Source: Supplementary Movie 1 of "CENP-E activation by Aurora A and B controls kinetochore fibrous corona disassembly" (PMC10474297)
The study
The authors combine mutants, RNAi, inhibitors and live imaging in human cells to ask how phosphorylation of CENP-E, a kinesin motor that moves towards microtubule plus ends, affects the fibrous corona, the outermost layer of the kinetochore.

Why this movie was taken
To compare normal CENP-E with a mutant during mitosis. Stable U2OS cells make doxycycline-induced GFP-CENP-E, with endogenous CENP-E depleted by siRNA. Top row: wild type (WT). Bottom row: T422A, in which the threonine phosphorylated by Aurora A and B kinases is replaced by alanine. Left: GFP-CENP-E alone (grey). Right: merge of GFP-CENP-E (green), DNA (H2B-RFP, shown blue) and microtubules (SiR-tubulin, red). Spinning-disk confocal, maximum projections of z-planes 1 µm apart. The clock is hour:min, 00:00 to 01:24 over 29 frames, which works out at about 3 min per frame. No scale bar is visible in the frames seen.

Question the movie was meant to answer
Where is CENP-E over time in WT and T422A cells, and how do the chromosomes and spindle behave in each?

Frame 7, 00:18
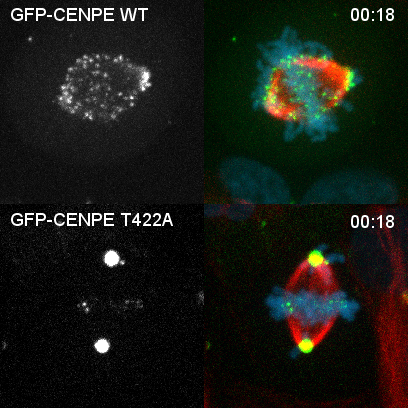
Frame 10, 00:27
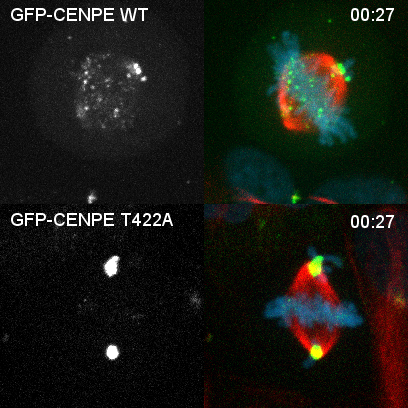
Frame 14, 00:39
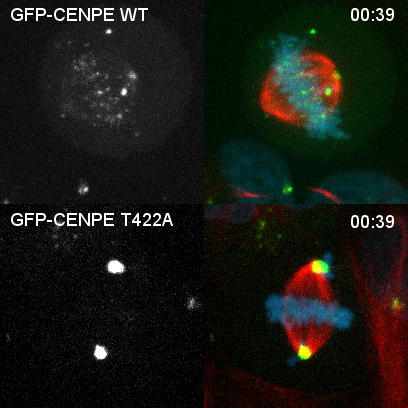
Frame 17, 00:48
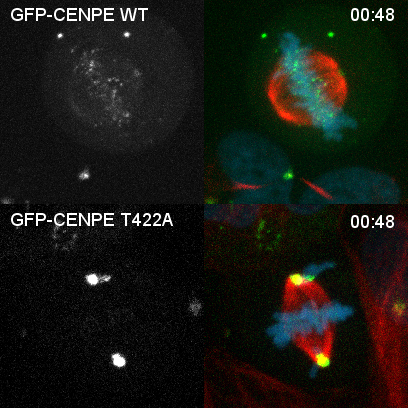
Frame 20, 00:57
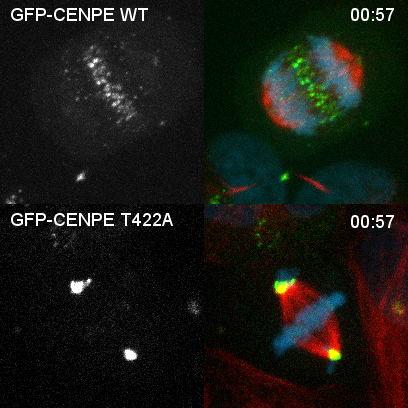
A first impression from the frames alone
Discrete bright WT CENP-E particles at the cell periphery during metaphase. From 00:36 to 00:51 one or two compact, bright CENP-E puncta per frame lie near the rim of the WT cytoplasmic haze, with no visible chromatin. Similar isolated puncta appear around 00:18-00:27. They are brighter than most plate kinetochores and change position between frames. At 00:54 no comparably bright one is obvious. The notes do not explain them. CENP-E walks toward plus ends, and astral plus ends point at the cortex, so these could be motor clusters or detached corona fragments carried outward. The mutant would then show the opposite sorting, gathering at minus ends with no comparable peripheral particles obvious. Leftover G2 cytoplasmic puncta, aggregates or particles outside the cell are alternatives.

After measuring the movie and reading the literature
Bright CENP-E specks away from the chromosomes
In one normal dividing cell, one or two very bright specks of the motor protein CENP-E appear away from the chromosomes in metaphase; similar specks appear in a few other cells, including a mutant one without microtubules, so they are more simply stray clusters or debris than cargo carried outward, though what they are made of is untested.

What these specks are made of, and whether they lie inside the cell, cannot be tested here: no membrane, corona or centromere marker and only 3-min frames. Their presence can be.

They are real. In one wild-type metaphase cell, two particle sequences stand 200-216 grey levels above background, with noise SD about 2. In all six frames their peaks exceed every on-chromosome CENP-E spot, and they carry no visible H2B or tubulin. One on-chromosome spot in frame 13 has a larger summed signal. They are unlikely to be lost chromosomes: off-spindle kinetochore pairs elsewhere show DNA. "Near the edge" holds in projection for one of two: the other sits two thirds of the way out. A similar spot lies outside the cell outline.

The proposed cause, a plus-end motor carrying clusters or corona fragments outward, is not supported. Radius increases in neither particle (72, 67, 73, 74 and 51, 51, 50, 46 px), though fast runs between frames would be missed. Similar chromatin-free particles occur beside a T422A cell in nocodazole, some before kinetochores load CENP-E, one followed for 22 min, and in a wild-type cell given a CENP-E inhibitor plus nocodazole. That meets two of the finder's refuters if the particles are the same kind, which is inferred. The wild-type/mutant contrast in the main movie is confounded by display scaling.

The evidence against my reading matters. Only 2 of 16 other cells show clear cases, and the only other untreated wild-type cell has none in 46 frames. The main cell's particles were not traced to interphase puncta. The Movie 4 particle tracked longest first appears near the chromatin edge, so it may have been shed. The paper's own Fig. 5f model draws reactivated CENP-E leaving the pole, so outward movement is plausible in principle. I therefore put stray assemblies or debris at about 60%, motor-carried clusters at 17% and shed corona at 15%.

The paper shows one of these dots, unmarked, in Fig. 1a, and others in Fig. 2c; Supplementary Fig. 1e has a small unmarked dot. Passages read do not discuss them. The nearest opened work, PMC10630089, reports CENP-E fragment clusters that survive nocodazole. Left as new is only a bright full-length wild-type particle in one metaphase cell. Fast volumetric imaging with membrane, Spindly and EB3 markers would settle it.

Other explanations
Percentages overlap for 1, which is part of the preferred reading.
1. Extracellular or neighbour-cell debris, including old midbody material (about 25-30%). For: 1 similar particle outside the outline; a bright persistent clump flanked by tubulin bundles between two interphase nuclei; sudden appearance and loss. Against: no tubulin at P1 or P2; nothing marks the membrane.
2. Active plus-end clusters carried towards the cortex (about 17%). For: known motility; P1 at the rim; the paper's Fig. 5f model draws reactivated CENP-E leaving the pole outward; WT pole clusters fade in frames 13-15 as P2 appears. Against: outward progress in 0 of 2; P2 not at the rim; similar particles with nocodazole in T422A. Sampling at 3 min makes this a weak refutation.
3. Corona fragments shed from kinetochores (about 15%). For: T422A travels in chunks in the paper; the Movie 4 particle emerging near chromatin. Against: reported stripping is poleward; some particles precede kinetochore loading; no departure seen in the main cell.
4. Kinetochores on lost chromosomes or fragments (about 5%). Against: no H2B at P1 or P2, while real cases show it (main frame 3; Movie 8 row 3).
5. Noise or compression (<1%). Against: peaks about 100 SD, several frames, and visible in published Fig. 1a.

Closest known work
Nearest: PMC10630089 (opened, passages). Farnesylated CENP-E 2111-C recruits RZZ-Spindly to ectopic sites, and small clusters with ZWILCH remain in nocodazole. Same: off-kinetochore CENP-E clusters not needing microtubules. Differs: a fragment, interphase cells. Left as new: only bright full-length WT CENP-E particles in one metaphase cell, of unknown composition.
PMC10474297, the source (opened): poleward T422A chunks; opposite direction, mutant.
PMC8905165 (opened by keyword): recombinant CENP-E aggregates excluded from analysis; in vitro.
PMC5346764 (opened by keyword): CENP-E at the midbody, a possible source of remnants; no metaphase particles in passages read.
PMC10711656 (opened by keyword): only reference-list hits.
PMC7994562 (not opened; title and abstract): secreted midbody remnants; nothing on CENP-E seen.

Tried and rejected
- WT/T422A contrast in the main movie: rejected, since the T422A panel is displayed darker (median 4-5 against 20-22) and its poles saturate; faint particles could be hidden.
- First Movie 7 list: discarded, captions were detected; redone with masking.
- Automated count across movies is unreliable as a rate: both Movie 7 GSK rows had too few on-DNA spots to score (0 of 0); Movie 9 T422A + Cmpd-A + siSpindly flagged 28 of 32 frames and Movie 8 WT + Cmpd-A + siSpindly 7 of 46, which look like kinetochores on off-plate or DNA-poor spots, or neighbour signal; Movie 5 flagged 1 of 10 and 2 of 33; Movie 4 T422A only 3 of 17 despite a visible particle. I used by-eye counts for repeats and quote these as measured.
- Earlier claim of a 24-min Movie 4 track starting at frame 6: narrowed to frames 7-18, because the frame-6 spot lies at the chromatin edge.
- Other Movie 4 links at the DNA edge: not used.
- Outward transport: radius over time, 0 of 2.

